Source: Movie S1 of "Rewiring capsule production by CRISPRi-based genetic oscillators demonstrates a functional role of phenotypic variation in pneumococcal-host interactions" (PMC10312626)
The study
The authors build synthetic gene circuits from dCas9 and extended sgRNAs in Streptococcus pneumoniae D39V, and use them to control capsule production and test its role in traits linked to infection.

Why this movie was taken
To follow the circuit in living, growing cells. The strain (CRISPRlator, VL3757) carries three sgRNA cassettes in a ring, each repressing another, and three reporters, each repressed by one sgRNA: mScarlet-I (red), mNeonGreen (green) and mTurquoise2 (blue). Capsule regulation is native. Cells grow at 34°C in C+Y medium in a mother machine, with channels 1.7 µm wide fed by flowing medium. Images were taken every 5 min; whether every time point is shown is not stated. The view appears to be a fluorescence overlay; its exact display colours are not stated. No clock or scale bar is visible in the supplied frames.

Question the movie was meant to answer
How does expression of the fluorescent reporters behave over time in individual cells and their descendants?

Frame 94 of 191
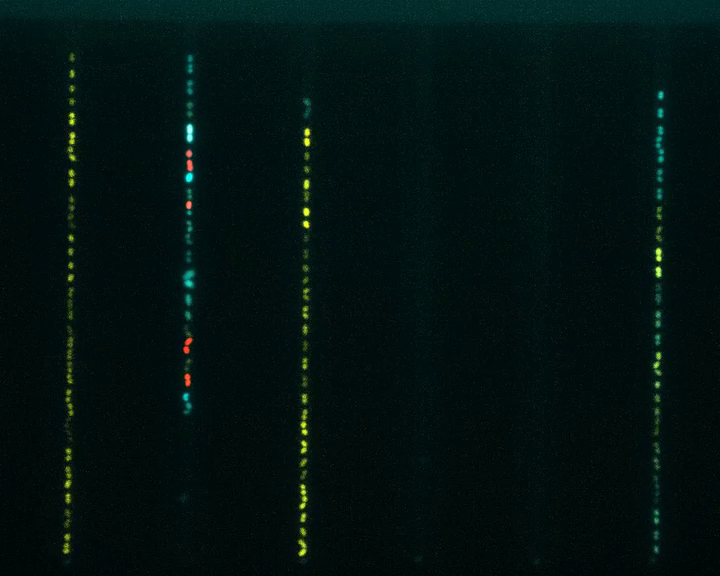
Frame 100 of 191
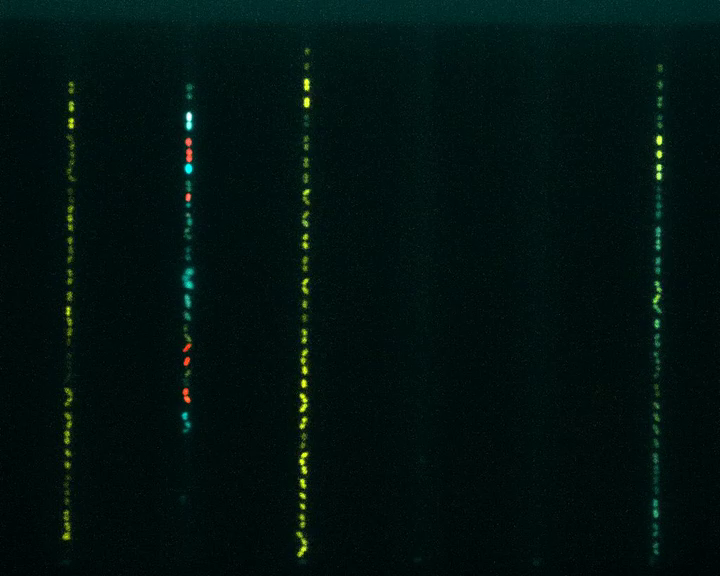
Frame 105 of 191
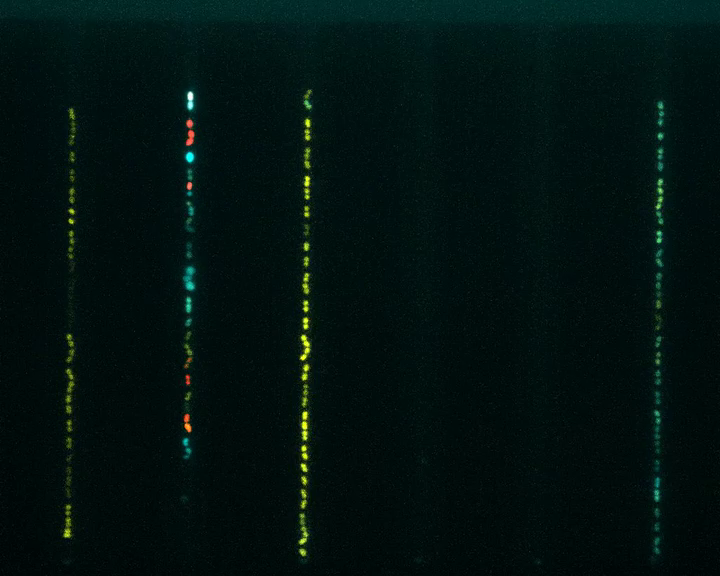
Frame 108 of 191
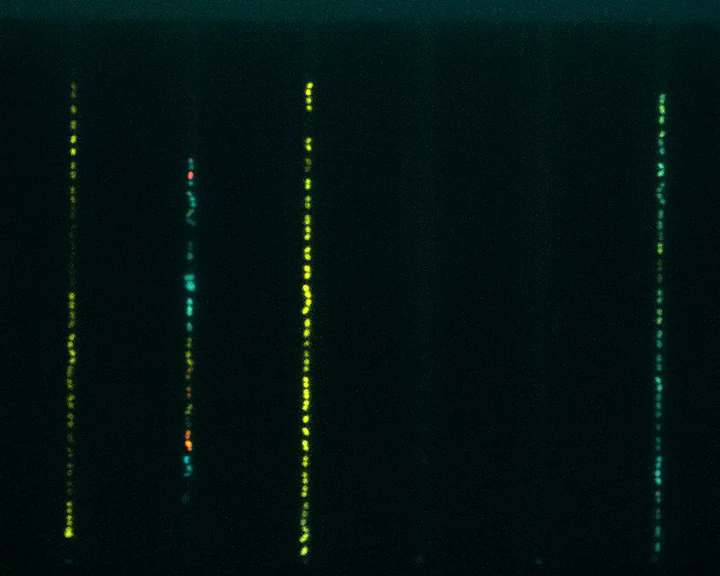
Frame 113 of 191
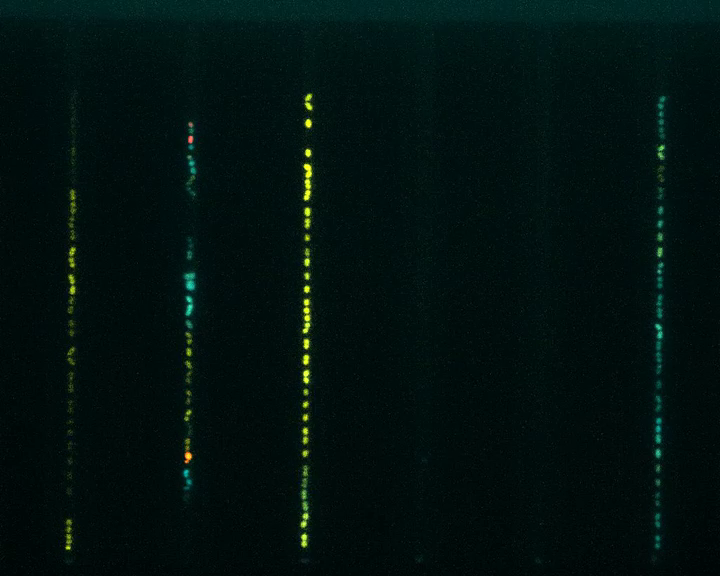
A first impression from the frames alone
MScarlet-I is lost selectively and quickly as mNeonGreen comes on, in a way leakage or uniform bleaching does not easily explain. Frames: two deep mScarlet-I cells each split into much dimmer halves whose summed mScarlet-I is far below the parent's, while their segment lengthens only about 1.1 to 1.2-fold. mNeonGreen in the same segment rises. The mScarlet-I trio nearer the opening keeps its brightness under the same illumination until it is swept out. A leaking cell should lose both proteins, and uniform bleaching should also dim the trio unless it keeps synthesising mScarlet-I. Inference: mScarlet-I may be actively degraded in cells that resume division, or be quenched or diluted by swelling that chain length does not show. Removal of old reporter would then sharpen this step more than the other handovers, where dilution seems to suffice.

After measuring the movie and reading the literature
Red reporter falls faster than dilution, cause unknown
In six of six fading red cell groups followed through the switch towards green, summed red signal fell more than growth alone would allow, but light-induced bleaching and a distorted, clipped red display were not excluded, so active destruction of the red protein is not shown.

The decisive tests cannot be run on this file: there are no raw intensities, bleaching control, synthesis block or protease mutant. The first reader's own control also fails. The red trio is clipped at 255 and was still brightening earlier, so its steadiness does not rule out bleaching.

The loss itself is there. The circuit passes from red (mScarlet-I) to green (mNeonGreen). If red synthesis stops and the protein is stable, growth dilutes it but the sum over a mother and her daughters should hold. In six of six fading lineages that I tracked, it does not. Cells A, B, C and E in the second channel keep 16-19% of their displayed red over 8-12 frames, and two pairs in freely growing channel 3 keep 27-31% over 5-8 frames. Length rises at most about 1.4-fold. Local strain in channel 3 is about 0.045-0.07 per frame. Green clearly rises in four of the six, weakly in E and the lower channel-3 pair. The six were chosen because they faded, so this is not a frequency. Neighbouring channels show no missing time at the chain's slides at f101 and f106.

How large the loss is remains uncertain. Red cells look narrower than green ones at the same peak, unlike in the companion movie, which suggests a nonlinear red display, although the implied powers range from about 1 to 2 and focus could contribute. Undoing a power of 2 raises the kept fraction to 37-59%. No power up to 6 restores conservation in any of the six, so display distortion exaggerates the fall but does not alone produce it.

The cause is untested. Bleaching of old protein after synthesis stops is my leading guess: a related protein, mScarlet-I3, bleaches readily in bacteria. Two measurements oppose it. The pink cell stays near 90, and D, next to fading C, holds 92-106 through f118 while green more than doubles. Both are clipped and may still make red. D is also no longer the clean control I first took it for: its segment grows from 12 to 21 px, perhaps including a neighbour, so loss cannot be tied to division. D speaks equally against dilution alone and against removal in every greening cell. Leakage is unlikely because green is retained, and the strain lacks lytA.

The paper plots the handover in normalised means. I found no treatment of reporter turnover there or in the published version. What is left is a repeated excess loss, most probably bleaching enlarged by display; active removal remains possible but unsupported.

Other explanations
1. Active removal of mSc (proteolysis), about 20%, untested. For: excess loss in 6 of 6; mNG rises in the same cells. Against: D retains summed red while growing and greening (clipped); no degradation tag on mSc is listed in the strain table.
2. Mostly display: dilution plus nonlinearity, clipping and thresholding, about 20%. For: narrow red profile in this movie but not media-5; clipped starts. Against: no power up to 6 conserves the sum in 6 of 6; E and both channel-3 pairs are unclipped at the tabulated frames; E shrinks in displayed area, so a constant black offset cannot restore it (inference).
3. Leakage or lysis, about 3%. Against: mNG is kept and rises in A, B, C; VL3757 is lytA::cat.
4. Focus change, missing frames or neighbour swap, about 5%. Against: checks. Tracking was by manual windows.
5. Quenching or oxidation, about 2%, untested.

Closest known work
Nearest opened: PMC10656556, the published version of this study: same circuit and handover; no reporter-turnover analysis found. Its supplements and source data were not opened. What is left as new is only the measured excess loss in 6 lineages, cause unknown.
PMC12002091 (opened): red protein bleaching in bacteria; mScarlet-I3 t1/2 0.4 s of exposure at its settings. Same confound, different variant, species and illumination.
PMC7265303 (opened): E. coli CRISPRlator group; reporters carry added degradation tags, unlike those listed here.
PMC6562690 (opened): mScarlet-I introduced in pneumococcus; the passages returned gave no turnover data.
PMC5143411, PMC5742171 (not opened): S. mutans degrons, leads only.

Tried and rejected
Pure display nonlinearity: rejected as sole cause after a check (0 of 6 conserved at any power to 6). D as a non-dividing control: withdrawn, its segment nearly doubles. Trio as a no-loss control: clipped and brightening. Missing frames at f101/f106: not supported. mNG as a decay control: channel-6 clusters were still gaining and the channel-1 group was leaving the field, so uninformative. Static yellow cells in channel 1 (G sum 165 -> 79 over 72 frames) say nothing about mSc. The frame interval of this file is not established, so rates are per frame.

